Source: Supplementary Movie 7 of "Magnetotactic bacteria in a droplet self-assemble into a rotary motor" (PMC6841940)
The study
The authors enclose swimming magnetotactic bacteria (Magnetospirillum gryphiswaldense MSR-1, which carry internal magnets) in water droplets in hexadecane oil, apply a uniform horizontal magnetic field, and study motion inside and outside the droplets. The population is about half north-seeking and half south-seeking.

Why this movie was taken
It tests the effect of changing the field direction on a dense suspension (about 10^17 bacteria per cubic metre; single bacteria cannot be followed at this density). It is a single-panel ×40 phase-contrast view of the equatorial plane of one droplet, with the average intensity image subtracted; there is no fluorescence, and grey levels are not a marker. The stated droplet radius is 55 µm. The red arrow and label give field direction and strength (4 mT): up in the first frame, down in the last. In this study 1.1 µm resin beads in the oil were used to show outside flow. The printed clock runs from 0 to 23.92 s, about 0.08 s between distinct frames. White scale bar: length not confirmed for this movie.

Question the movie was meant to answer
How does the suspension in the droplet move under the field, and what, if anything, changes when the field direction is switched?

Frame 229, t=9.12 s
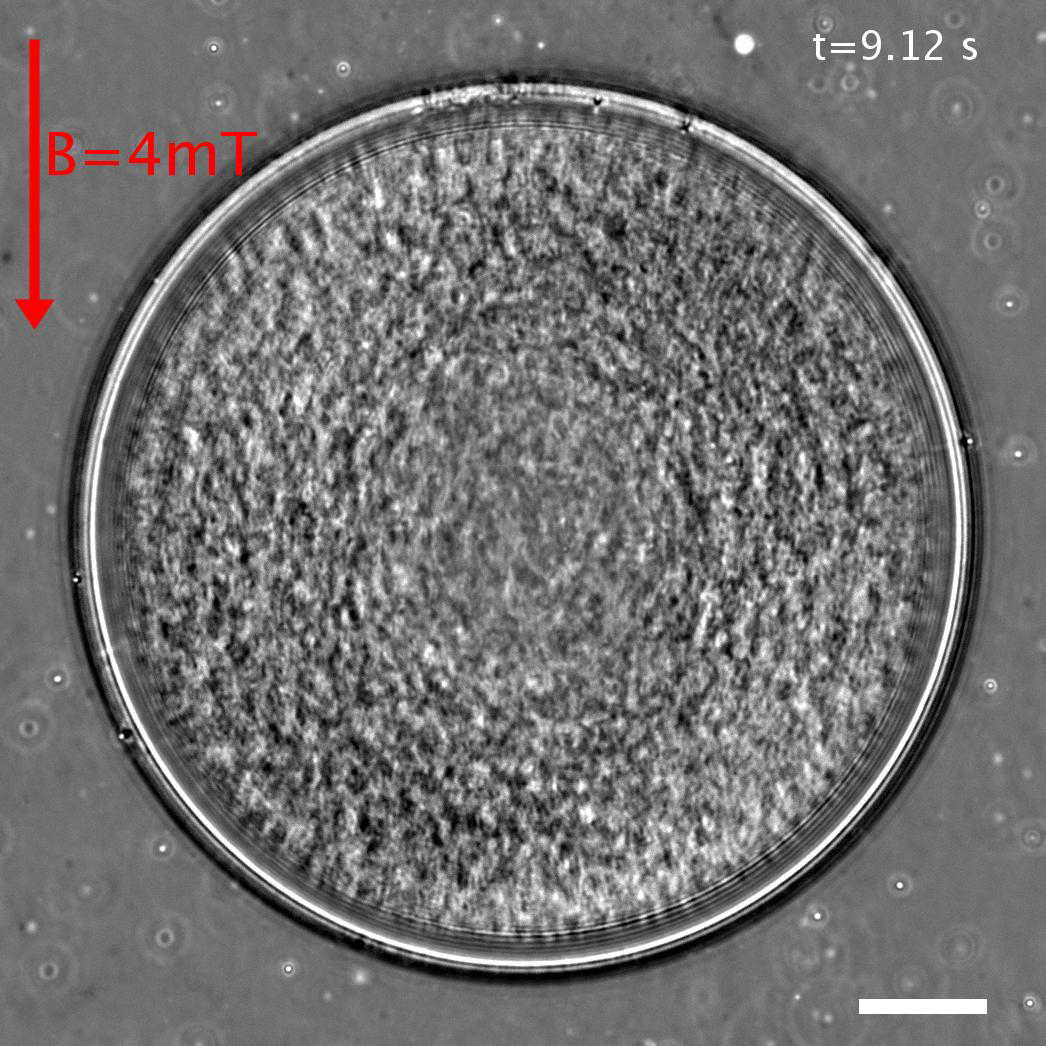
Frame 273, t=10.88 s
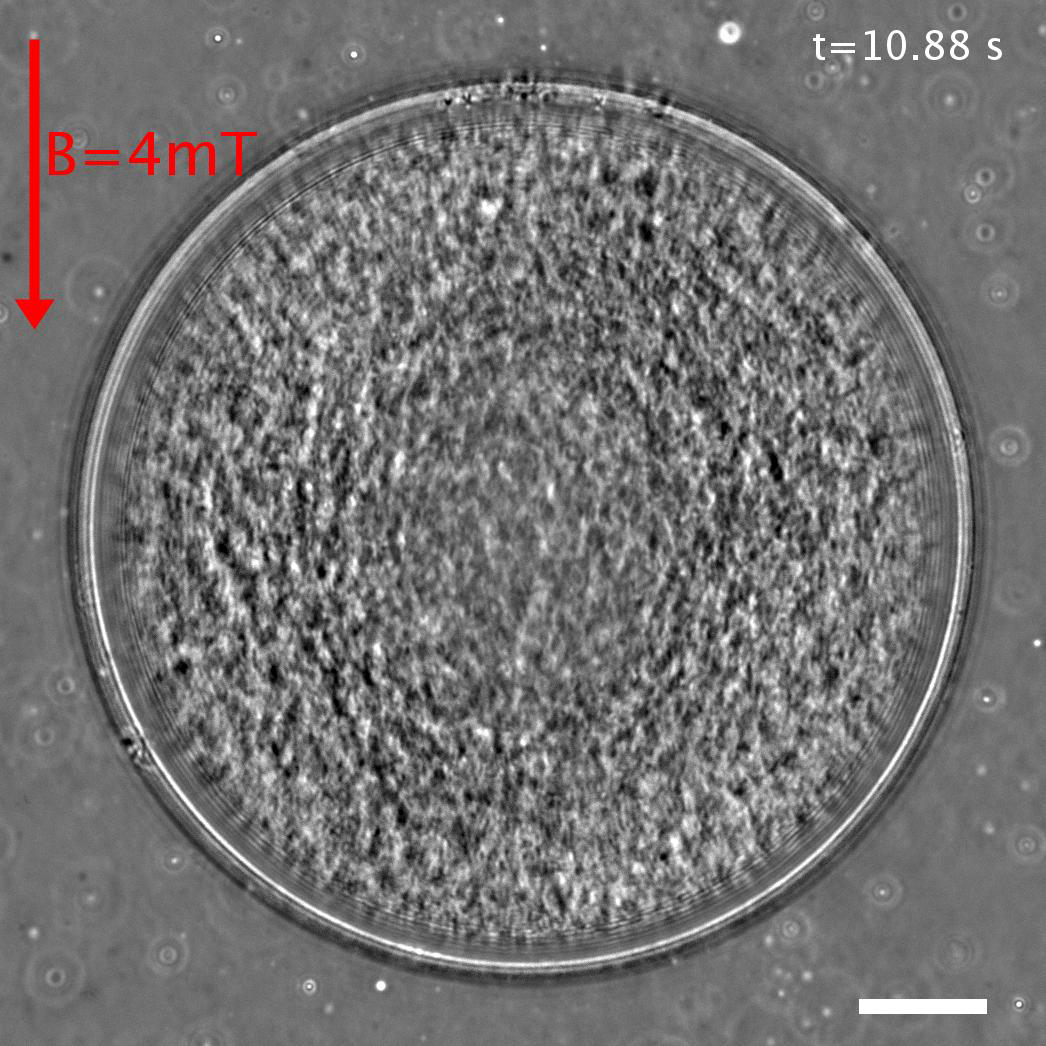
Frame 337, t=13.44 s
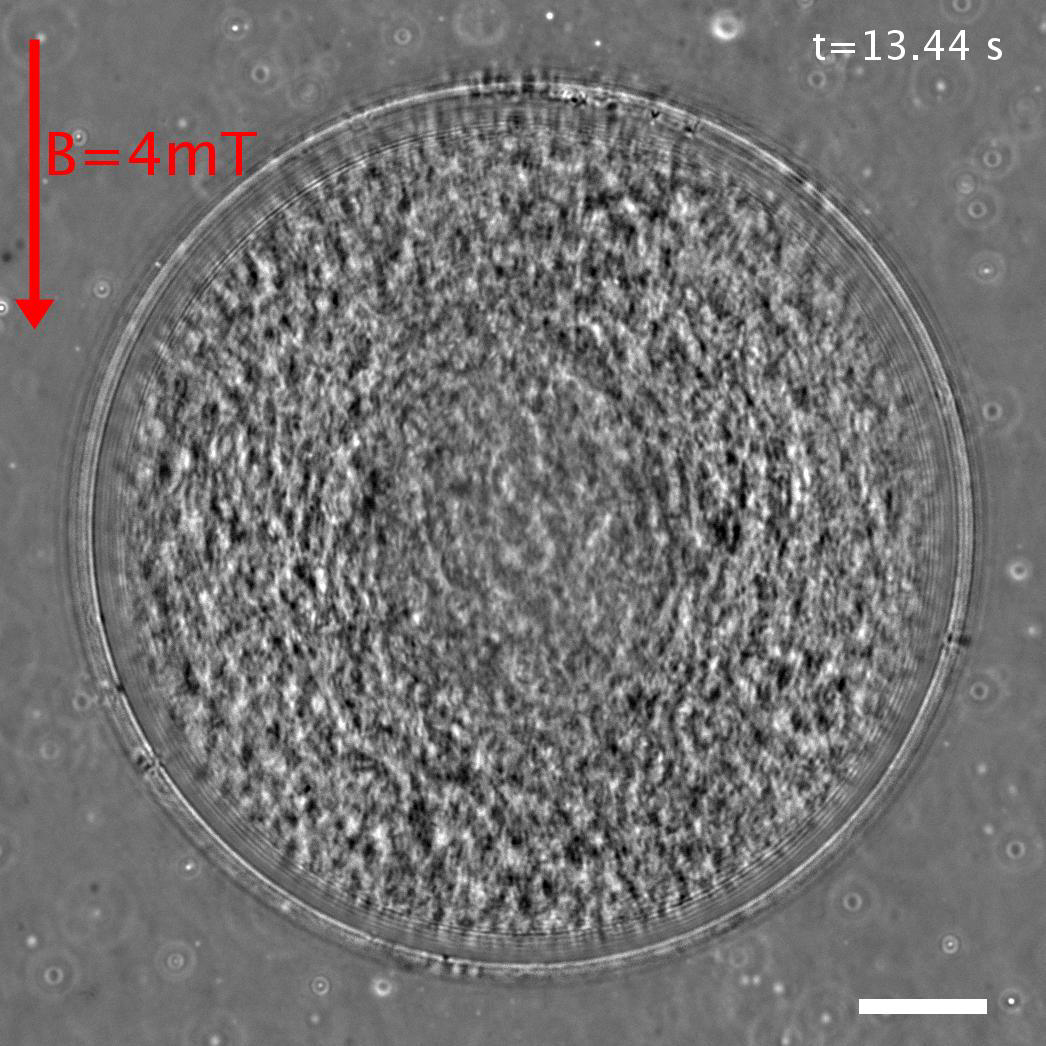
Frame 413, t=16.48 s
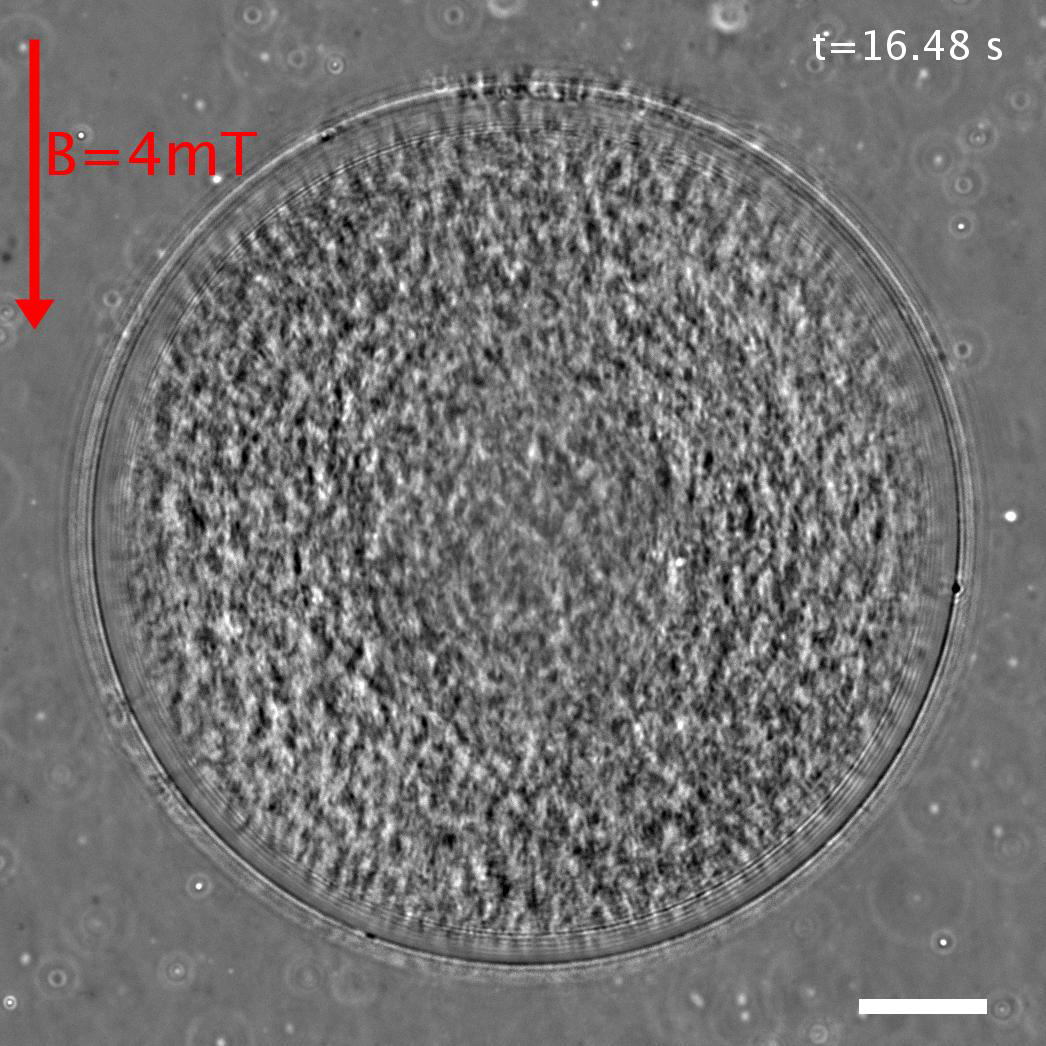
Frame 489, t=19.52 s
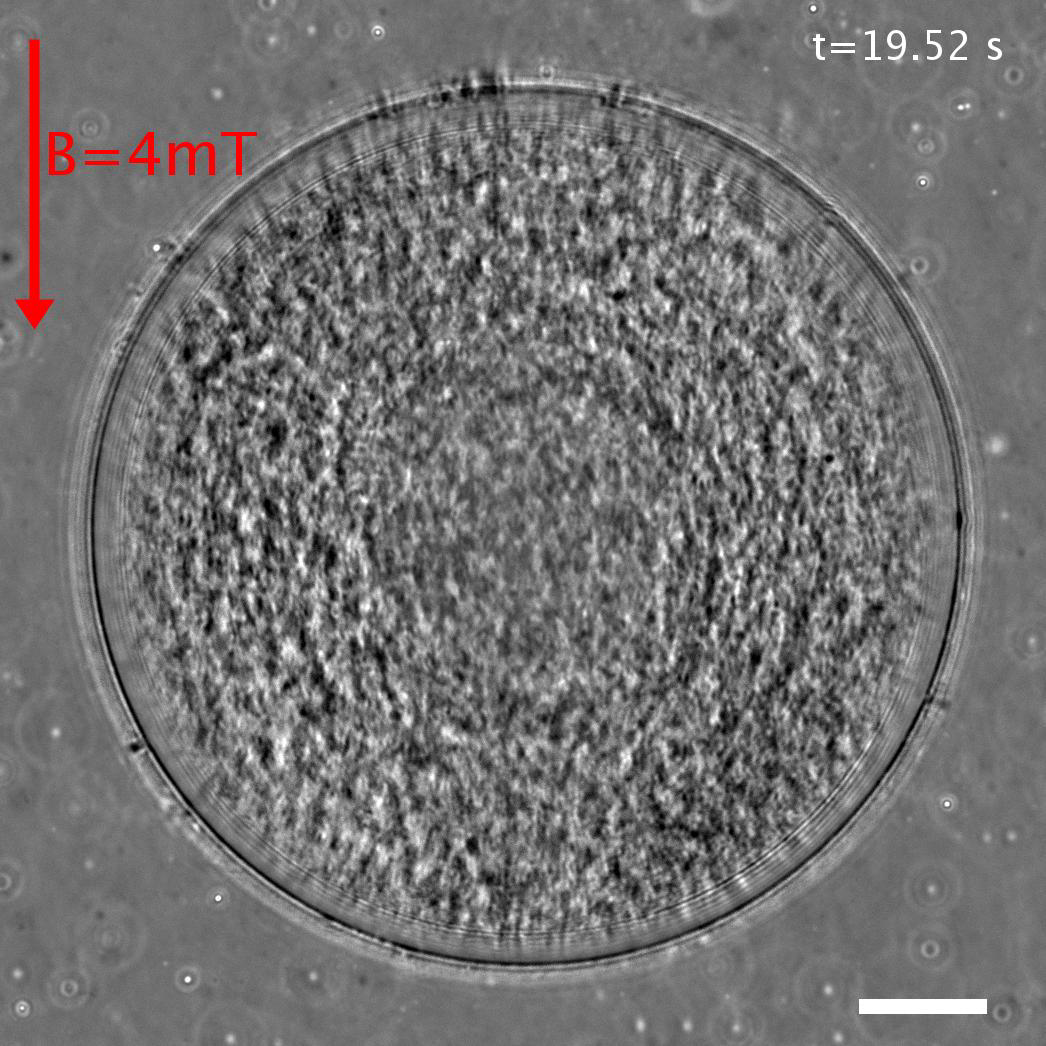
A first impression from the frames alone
The new vortex starts at the interface and invades a core still turning the old way. Seen (notes 4 and 5): at about 10.3-10.9 s the outer layers already move weakly counterclockwise while the core still turns clockwise; the core stops at about 11 s and the new sense spreads inward. Known: viscous momentum crosses a 55 µm water droplet in milliseconds, so seconds of opposed layers cannot be inertia and must reflect two drives acting at once. Inference: cells arriving at the interface drive the new sense while cells still crossing the interior, or their own swimming seen as texture motion, give the old one.

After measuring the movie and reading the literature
Bacterial vortex reverses from its edge inward
In the one droplet filmed, when the magnetic field on a dense swirl of magnetic bacteria was flipped, the outer part began turning the new way about one second before the centre did; the authors' idea that cells crossing the droplet briefly keep the centre turning the old way fits, but was not tested here.

Two limits come first. This is one reversal in one droplet, with no independent repeat; and there are no beads inside the droplet, so flow and cell swimming cannot be separated. The cause of the order is therefore inferred, not tested.

Magnetotactic bacteria in a droplet swirl clockwise under a steady field. Here the field is switched off, then reversed, and the swirl ends up counterclockwise. What is seen holds: at 10.3-10.9 s, 4 of 8 rings (the inner half) move clockwise at 1 to 2 µm/s, 3 of 8 (outer) move counterclockwise at about 1 µm/s, and one is undecided. The ring at 0.6-0.75 R changes sign about 1 s before the core, in all 1000 resamples of this event. The order within the inner 0.6 R is not resolved. A brightness jump at frame 256 does not create the pattern at lags 1-2; at lag 4 the measurement fails. The authors' maps of the same event, Movie 9, agree. Onset from zero field in Movie 4 is not edge-first.

Two points in the first reading need changing. The core is not just still turning: with no field it stops and slightly reverses, and clockwise motion restarts under the opposite field. And counterclockwise motion shows first beside the old poles, not the predicted sectors, although that offset also exists in both steady states, so it says little about cause.

The idea of two overlapping drives fits and is the authors' own: stored cells cross the droplet, briefly giving a clockwise current, then gather at the new poles and drive the opposite motor (Fig. 5). The brief current is core-weighted. My further idea, that the tails of the streams set the order, is weak: the trend explains 26% of variance, and in the two-pattern fit the clockwise part had not faded when the edge flipped.

Other evidence against: near-wall counterclockwise patches existed before reversal (Fig. 2), and some outermost sectors hardly turned clockwise again, so part of the edge signal may be old counter-flow. Oil beads change sense in 5 of 12 sectors only. Movie 9 still shows clockwise motion just after its stated switch-off, so switch times are uncertain.

The nearest paper is the source itself. Movie 9 displays the order; what is left is its measured size and a weak zero-field rotation, each seen once. I score it as real, already displayed, and mostly explained.

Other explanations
1) Inertia or momentum diffusion. Against: milliseconds at this size (established knowledge), and by this movie's label rotation is near zero within about 0.5 s of field-off. Against that second point: Movie 9 still averages 3-6 µm/s CW at 17.8-18.5 s, after its stated switch-off at 17.68 s, so switch times are uncertain. About 0.02.

2) Artefact of the frame-256 brightness step. Against: survives split backgrounds at lags 1-2 and appears in the authors' PIV. About 0.03.

3) A counter-rotating layer always present that becomes visible or spreads. For: CCW patches at r 398-424 px already exist under the up field at 30-120° and 210-270° (-1.5 to -2.6 µm/s), as in Fig. 2e-f. In the outermost band of both analyses, sectors 0-90° and 180-270° sign-change at or near the start of the search window (main 9.0-9.2 s; Movie 9 19.5-20.0 s), so they hardly turned CW again: CCW there may be the old counter-flow, not new. Against: the 0.64-0.84 R rings averaged +4.9 to +6.1 before, +1.3 to +2.8 just after reversal, then negative: a real switch. As a seed 0.4; as the whole story 0.15.

4) Texture shows swimming only, the fluid reverses together. For: no inside tracers. Oil beads (475-512 px) change from CW to CCW in only 5 of 12 sectors between the two steady states; 2 of 12 (90-120°, 270-300°) become more CW; the equatorial 0-30° sector I could cite for gradual reversal (+0.5 to -3.3 µm/s) is the most favourable one. Not excluded, about 0.15.

5) A true travelling front ('invasion'). Not needed: two changing patterns give similar crossings. About 0.1.

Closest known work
PMC6841940 (source, opened): the nearest; same event and mechanism, with velocity maps in Movie 9. Left as new: only the measured edge-to-core lead of about 1 s and the weak CCW rotation at B=0, both n = 1.

PMC11929451 (opened at passages): spontaneous periodic vortex reversal of dense bacteria in wells from interacting azimuthal modes; no external field, and no counter-rotating edge flow seen for the stable vortex.

PMC7419309 (opened at passages): magneto-convection of magnetotactic bacteria in channels; no field-reversed droplet vortex in the passages found.

Not opened: PMC9365388 (abstract opening only, single cells in chambers); Wioland et al. PRL 2013 (cited in the peer review, a lead only). Five searches found no radially resolved field-driven reversal of a bacterial vortex.

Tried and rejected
PIV at lag 3-4: decorrelated; it does not keep all signs. First PIV run out of memory, redone. Wall-layer and rim-speck correlation erratic in short epochs, used only for steady patches. Position map of sign change: trend only, several bins against. Sector order as evidence for stream tails: withdrawn, because the same offset exists in both steady states. Oil beads as proof of fluid reversal: withdrawn, 5 of 12 sectors only. B=0 lasts about 1.3 s on this movie's label but 1.76 s in the Movie 9 description, unexplained, so delays after switching are uncertain by some tenths of a second. Movies 1, 2, 3, 5, 6, 8 not opened; none is described as a reversal.

